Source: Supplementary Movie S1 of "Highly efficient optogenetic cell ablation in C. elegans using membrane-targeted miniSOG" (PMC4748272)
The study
The authors work with miniSOG, a genetically encoded protein that produces reactive oxygen species under blue light. They express it in chosen tissues of living C. elegans, either untargeted in the cytosol or attached to different targeting signals, and compare animals before and after illumination.

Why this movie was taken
It belongs to the epidermis experiments. The worms are adults carrying Pcol-19-miniSOG, the untargeted cytosolic form expressed in the adult epidermis, used for comparison with the targeted forms. Two panels side by side, labelled "before illumination" (left) and "after illumination" (right). The view is low-magnification transmitted light in grey tones; no fluorescent marker is shown and the worms appear dark. The text gives 12 min of blue light (LED, about 2 mW/mm2) for this strain; the movie legend does not repeat the dose. Each panel has a clock running from 00:00 to 01:00 (legend: time in min; read here as min:s, so about 1 s per frame over 61 frames). No scale bar is visible.

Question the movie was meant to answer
How do these worms move and hold their bodies before and after blue light, and is there any difference?

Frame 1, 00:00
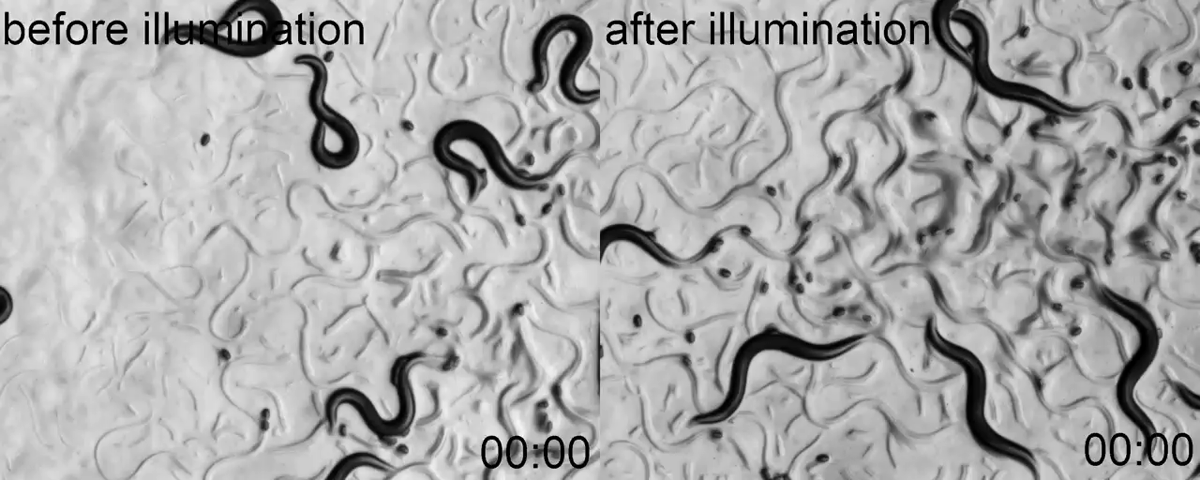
These are adult C. elegans crawling on a bacterial lawn, and crawling depends on their skin as well as on nerve and muscle. Motor neurons alternately contract dorsal and ventral body-wall muscle. From other work, attachment structures in the thin, largely syncytial epidermis (mainly hyp7) pass that force to the collagen cuticle, while internal pressure keeps the body stiff enough to bend and push against the surface. The epidermis also secretes the cuticle and seals the animal.

Here the adult-specific col-19 promoter puts miniSOG free in epidermal cytosol. Blue light excites its flavin cofactor, which passes energy or electrons to oxygen and makes short-lived reactive species. The experiment asks whether oxidising the cytosol, rather than a targeted site, harms the skin enough to impair movement or posture.

Before illumination, the adults hold deep bends and some loop onto themselves, so their muscles can shorten one side strongly. After illumination, most hold shallower, extended S-shaped waves, though one still curls tightly. None looks shrunken or collapsed, which argues against gross loss of pressure. The winding grooves record earlier crawling, and the small dark ovals are probably eggs. Posture alone cannot separate a paused or paralysed worm from a moving one, and different animals may be shown, so motion must decide.

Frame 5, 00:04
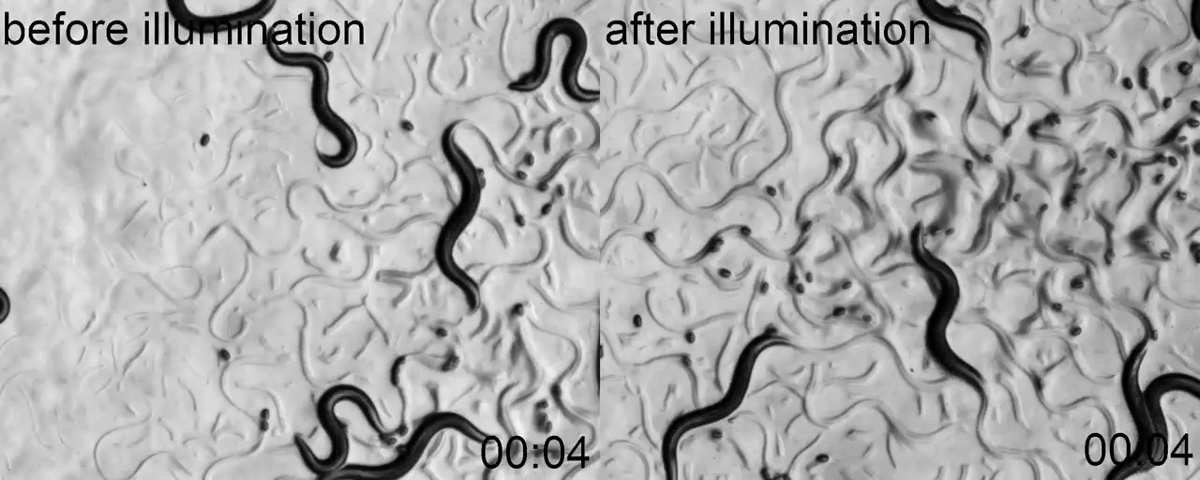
Motion settles the question posture left open: worms on both sides are crawling, so the illuminated animals are not paralysed. Before illumination, one deeply folded adult slides out of its bend into an extended S, its leading end swinging from side to side, while the looped worm opens its loop. After illumination, the central adult advances roughly half a body length in 4 s, also swinging its leading end. Another crawls off along its own curve, one leaves the field, and the tightly curled worm straightens as it moves out.

In both groups the body threads through bends that stay nearly fixed on the lawn, so waves run backward along each worm with little slip. That requires working motor rhythm, muscle and force transfer through the skin to the cuticle. Cytosolic oxidation has therefore probably left these links working, although milder damage could escape this view. The shallower bends probably reflect steady crawling rather than weakness; one pre-illumination worm barely moves.

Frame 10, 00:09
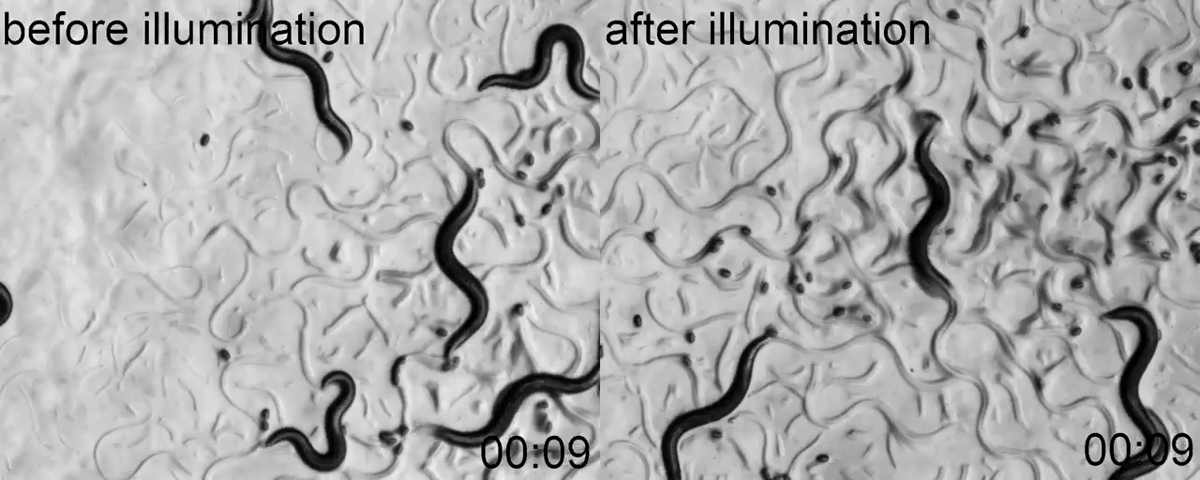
Cytosolic oxidation still shows no sign of stopping coordinated crawling. The central illuminated adult travels about another half body length in 5 s, its leading end swinging as the body follows. Near the lower edge, two illuminated worms lie side by side: one that had pushed in from the right slides off along the other's flank, and the worm it leaves behind switches direction at about 6 s. That worm had been moving out of the field; it now draws back up its own groove and pushes its former rear end out into a sharp hook. Strong one-sided muscle shortening therefore persists, and as suspected the shallower bends need not mean weakness. Touch may have prompted the switch, but one coincidence cannot show it.

The central unilluminated adult leaves its old loop and probes side to side, yet covers less ground, while two neighbours below it slide apart. One illuminated worm hardly moves but keeps its curve. An unilluminated worm also advances little, so stillness alone does not indicate injury.

The skin probably tolerates this dose because short-lived oxidants react close to miniSOG and cytosolic antioxidants absorb much of the rest, sparing membranes and muscle attachments. The movie cannot show this chemistry or exclude slower damage.

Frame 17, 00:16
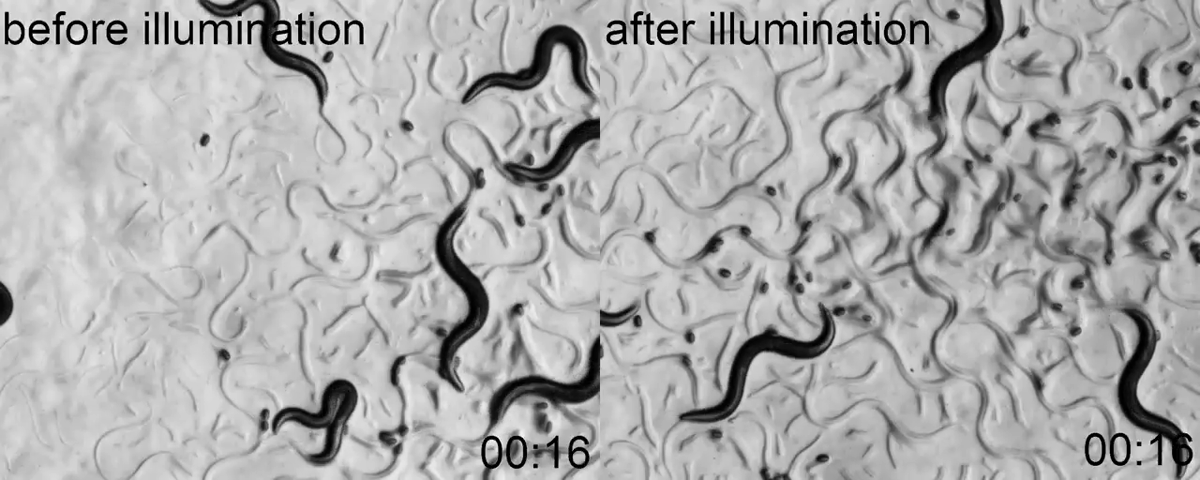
The illuminated adults now show more of their motor range, crawling, pausing and switching direction. The central one swings its leading end and threads most of its body out of the field, its rear following the same track. The previously still worm on the left moves off between about 10 and 14 s, back over the path it had come along in the first seconds, then pauses, so its earlier stillness was behavioural rather than paralysis. The lower-right worm extends its hooked end, then from about 13 s slides the other way along its own curve. Each of these two worms has now led with both ends, so one of its two runs must have been backward, even though head and tail cannot be told apart. In other work, forward and backward crawling use different motor neurons, B-type and A-type, with separate rhythm generators (PMC5780044). Both programmes therefore remain available, with skin and cuticle still transmitting force.

Before illumination, the lower adult folds tightly onto itself, another enters from the right, and three others only creep. Travel is therefore no lower after illumination here, but lawn conditions and arousal vary, so this does not suggest that light improves movement.

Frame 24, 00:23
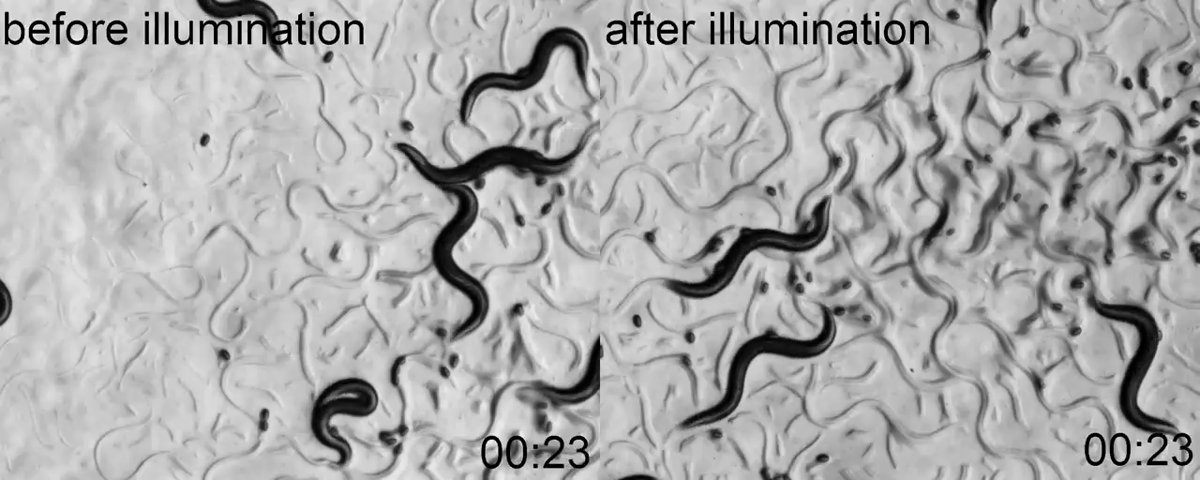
Both groups now crawl vigorously, so the earlier difference in travel was probably sampling of active and resting phases. Before illumination, the worm from the right edge unfolds its front and brings nearly its whole body into view. The central adult, which had been crawling away from it, backs up its own groove between about 18 and 20 s and stops as its trailing end meets that worm's front. In other work, activating posterior touch neurons promotes forward movement (PMC8827482), so contact behind could have checked this reversal, though a spontaneous pause would look the same. Below them, the folded adult slides its leading end along its own flank, as in an omega turn, but draws it back after 21 s into a hooked bend, so the turn is not completed.

After illumination, one worm enters from the left at 16 s and travels about a body length by 23 s, its leading end still swinging. The lower-right adult pauses, then switches direction again after 21 s and bends the end now leading sharply, strengthening the case for recoverable motor switching. Its neighbour on the left stays nearly still. Their skin evidently still carries muscle force to the cuticle, although subtler weakness remains possible.

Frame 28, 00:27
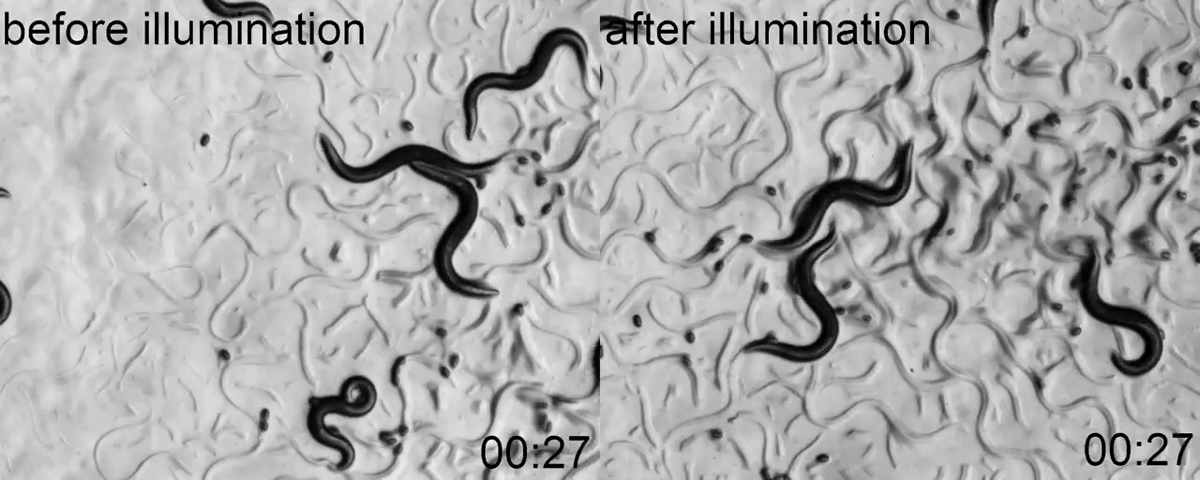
The illuminated adult that had stayed nearly still now crawls: from 24 s its front curves up toward its neighbour while its rear leaves its old position and follows the same track. This is the same worm that moved at 10 to 14 s and then rested, so it alternates between quiet and active spells rather than being paralysed. The neighbour advances roughly another half body length, its thin leading end swinging to alternate sides. The lower-right adult slides back up its own track until about 26 s, then curls its lower end into a hook. If that end is the head, this is a reversal followed by a sharp turn, a common reorientation sequence in other work, but head and tail are not clear.

Before illumination, the backing adult resumes after about 3 s and slides its trailing end along the other worm while its front leaves the old groove, moving roughly a third of a body length by 27 s with their bodies pressed together. Its halt on contact was therefore brief. The folded one tightens into a small ring by 24 s and holds it. Tight bending thus occurs in both groups, and the illuminated skin still bears it.

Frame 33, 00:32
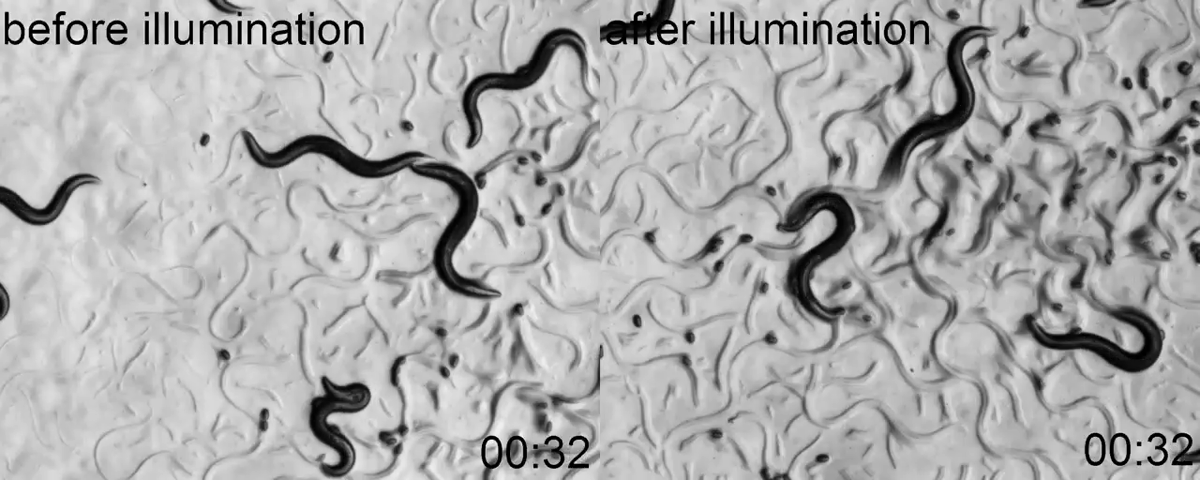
Illuminated adults still complete a full change of direction. The lower-right worm pushes its hooked end out along a new path from 28 s, while the opposite end draws down and around the same bend, leaving a hairpin by 32 s. This supports the hooked end being the head, and therefore the reversal, turn and forward-run sequence suspected earlier. The skin on the inside of that bend must compress while the outside stretches, yet force still reaches the lawn. Its newly active neighbour rounds the departing worm's rear, hooks the other way, draws its opposite end along behind and settles by 32 s.

Before illumination, the ringed adult's tip slides across its own body and emerges as the ring closes up. If that tip is the head, the posture resembles a delta turn, in which the head crosses fully over the body (PMC5030097). A new worm undulates in from the left. The adult that had been backing now rests, while its partner slides off along it. Pausing remains common without light, and neither group shows a distinctive defect at this resolution.

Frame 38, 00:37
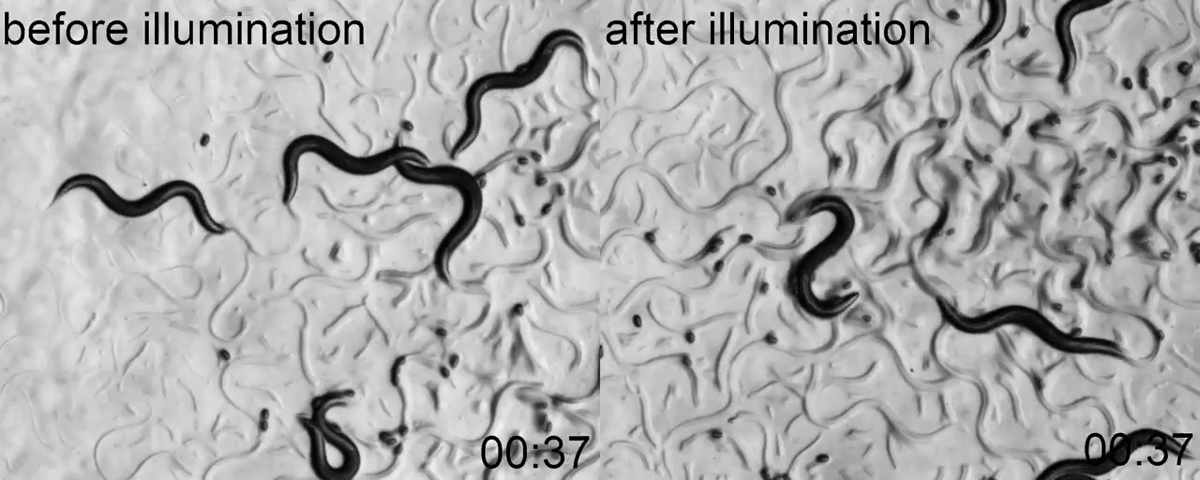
The lower-right illuminated adult now turns its sharp bend into a sustained forward run. Its leading end advances to alternate sides while the tail rounds the old hairpin and straightens out by about 36 s. The hairpin leaves no visible kink, so the skin and cuticle bend deeply and recover their shape, as expected if muscle attachments and internal pressure are sound. Its neighbour holds its curve, moving little beyond one curling tip, while two other illuminated worms push in at the edges and another leaves along its track.

Before illumination, the newcomer brings its whole body into view, passing regular waves backward. The adult that had rested beside its partner starts backing again after 35 s, drawing its front around the bend. The partner barely travels but swings its leading end widely off the old line, probably a steering movement of the head. The folded adult reorganises its coil: its other end loops across the body while the first ring is pulled out. The illuminated runner's waves are shallower than the newcomer's, but comparing two individuals cannot establish weakness.

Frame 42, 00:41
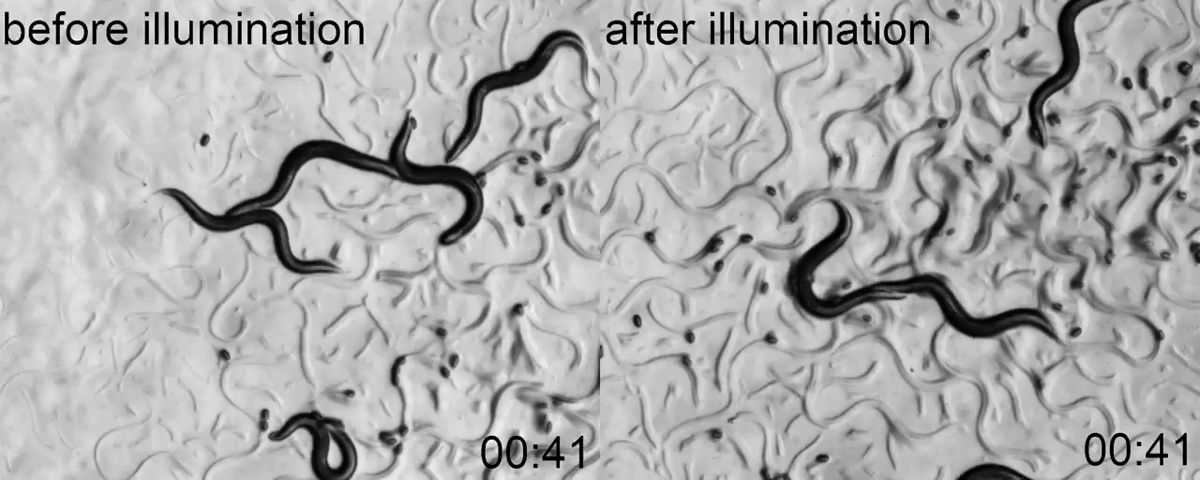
Worms in both groups now meet and slide past one another without stopping. The lower-right illuminated runner advances about a third of a body length, while its quiet neighbour starts to move again in the opposite direction to its last run: the curled tip now leads toward the runner and the other end draws out of the upper hook. By 41 s their leading parts lie side by side. The unilluminated newcomer does much the same: near the tip of the adult that came from the right edge it bends aside at 39 s, continues forward, and the two overlap along their fronts. That adult's free end leads onto new ground, so it is probably the head. The adult behind it backs up until about 40 s, its trailing end pushing out past its partner.

In other work, touch neurons are attached to the epidermis and depend on it for support (PMC6952388), so skin oxidation might have disturbed contact sensing. Continuing past contact is not evidence of that, because unilluminated worms also do it. The illuminated worms still pass waves along their bodies, so force transfer remains adequate.

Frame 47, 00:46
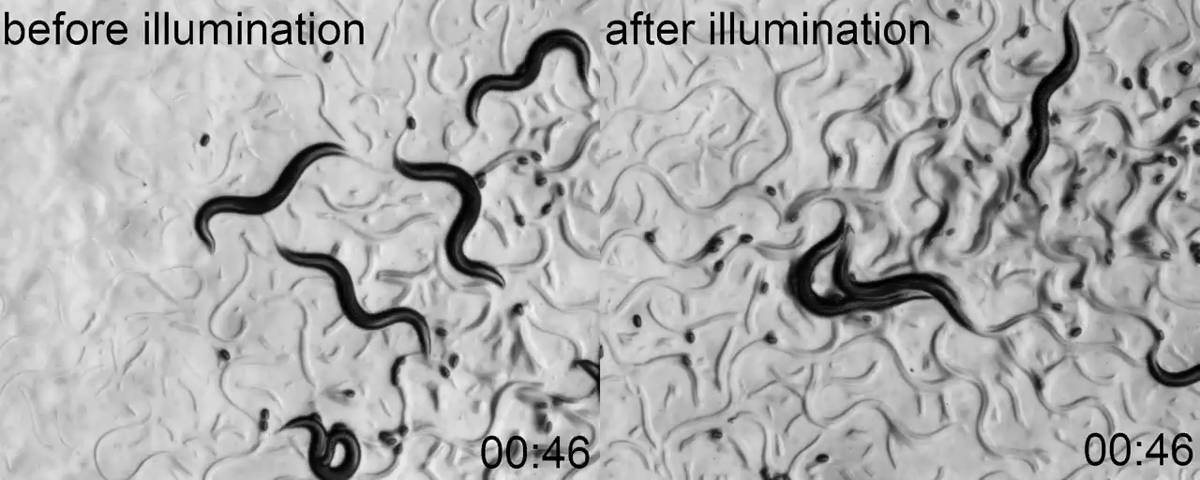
The forward-crawling programme now carries three unilluminated adults apart, and it is still working in illuminated skin. The newcomer travels more than half a body length in 5 s, its head swinging through about one side-to-side cycle every 3 s while the tail retraces the track. In other work, B-type motor neurons sense bending just ahead of them and copy it, which would explain this. The adult from the right edge keeps advancing with its opposite end trailing. The adult that had been backing stops and, from about 42 s, leads again with its original front, completing a reversal without turning.

After illumination, the runner slides about a third of a body length along its neighbour, and its front turns up inside that worm's bend from about 44 s. The neighbour's upper end draws down slightly, so the two probably pass in opposite directions, perhaps held together by their shared water film. Another illuminated worm crawls from the upper edge fully into view. The runner covers less ground than the newcomer, but it keeps about the same pace it had before contact, so this is one individual's speed and weak evidence of damage.

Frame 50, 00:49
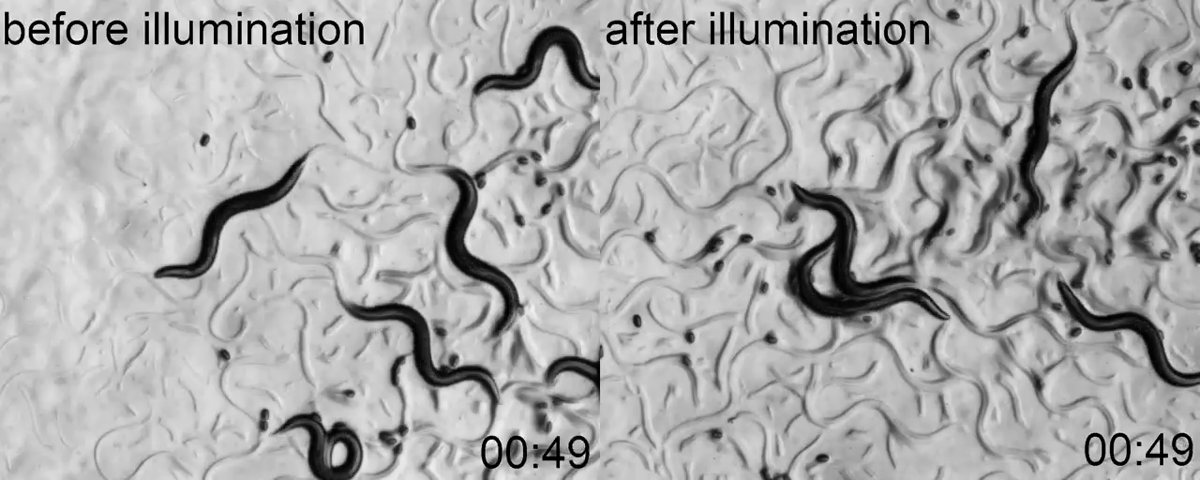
Illuminated adults can still crawl about as fast as the unilluminated ones. One enters from the lower right edge and travels about half a body length in 3 s, its head bending to alternate sides as the body follows. This is at least as fast as the newcomer before illumination, whose tail leaves its old bends while its head makes new ones. The runner's slower progress is therefore not a property of illuminated skin in general, and probably reflects differences between individuals.

That pair supports passing in opposite directions. The runner's head emerges above the neighbour's bend while its tail draws in; the neighbour's upper end slips down, and by 49 s its other end extends beyond the runner's tail. Both keep bending while sliding cuticle against cuticle, and the runner does not slow measurably, so the skin still transmits muscle force under any extra drag.

The upper illuminated worm advances more slowly, but the unilluminated ringed adult hardly moves, so individual speed remains a poor sign of injury. Delayed or subtler skin damage remains possible.

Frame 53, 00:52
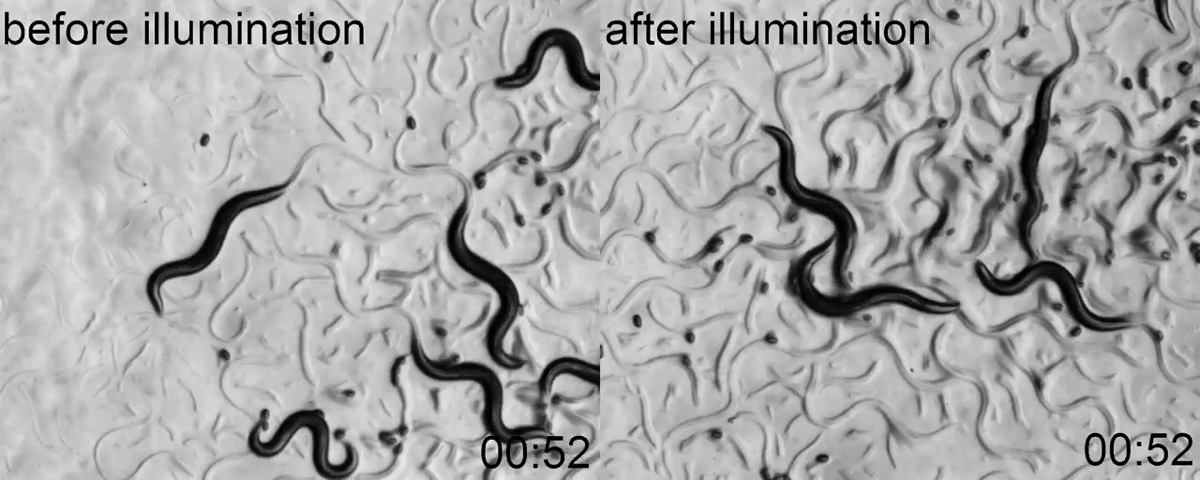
Resting and active states keep alternating in both groups. The unilluminated ringed adult, nearly still before, uncoils between 50 and 51 s into an open double bend with one end curled at its side, so its ring was a held posture that it could release. The newcomer and the adult that had earlier backed up both crawl steadily forward, each tail retracing the track; the latter swings its leading end from one side to the other in about 3 s. The newcomer reaches another worm coming in from the right edge and overlaps it without stopping.

The illuminated adult from the right edge advances nearly another half body length, bringing its tail into view. Its head bends down and then back up in that time, a rhythm roughly like that of the unilluminated newcomer. The runner's front frees itself from its neighbour, straightens by 51 s and then hooks sideways. It covers just under a tenth of its length each second, much as it did before and during contact, so drag against its neighbour was not what limited it.

The upper illuminated worm creeps until its lower end meets the crossing worm's back, which does not visibly stop that worm. Skin, cuticle and muscle therefore still work together, with no consistent group difference.

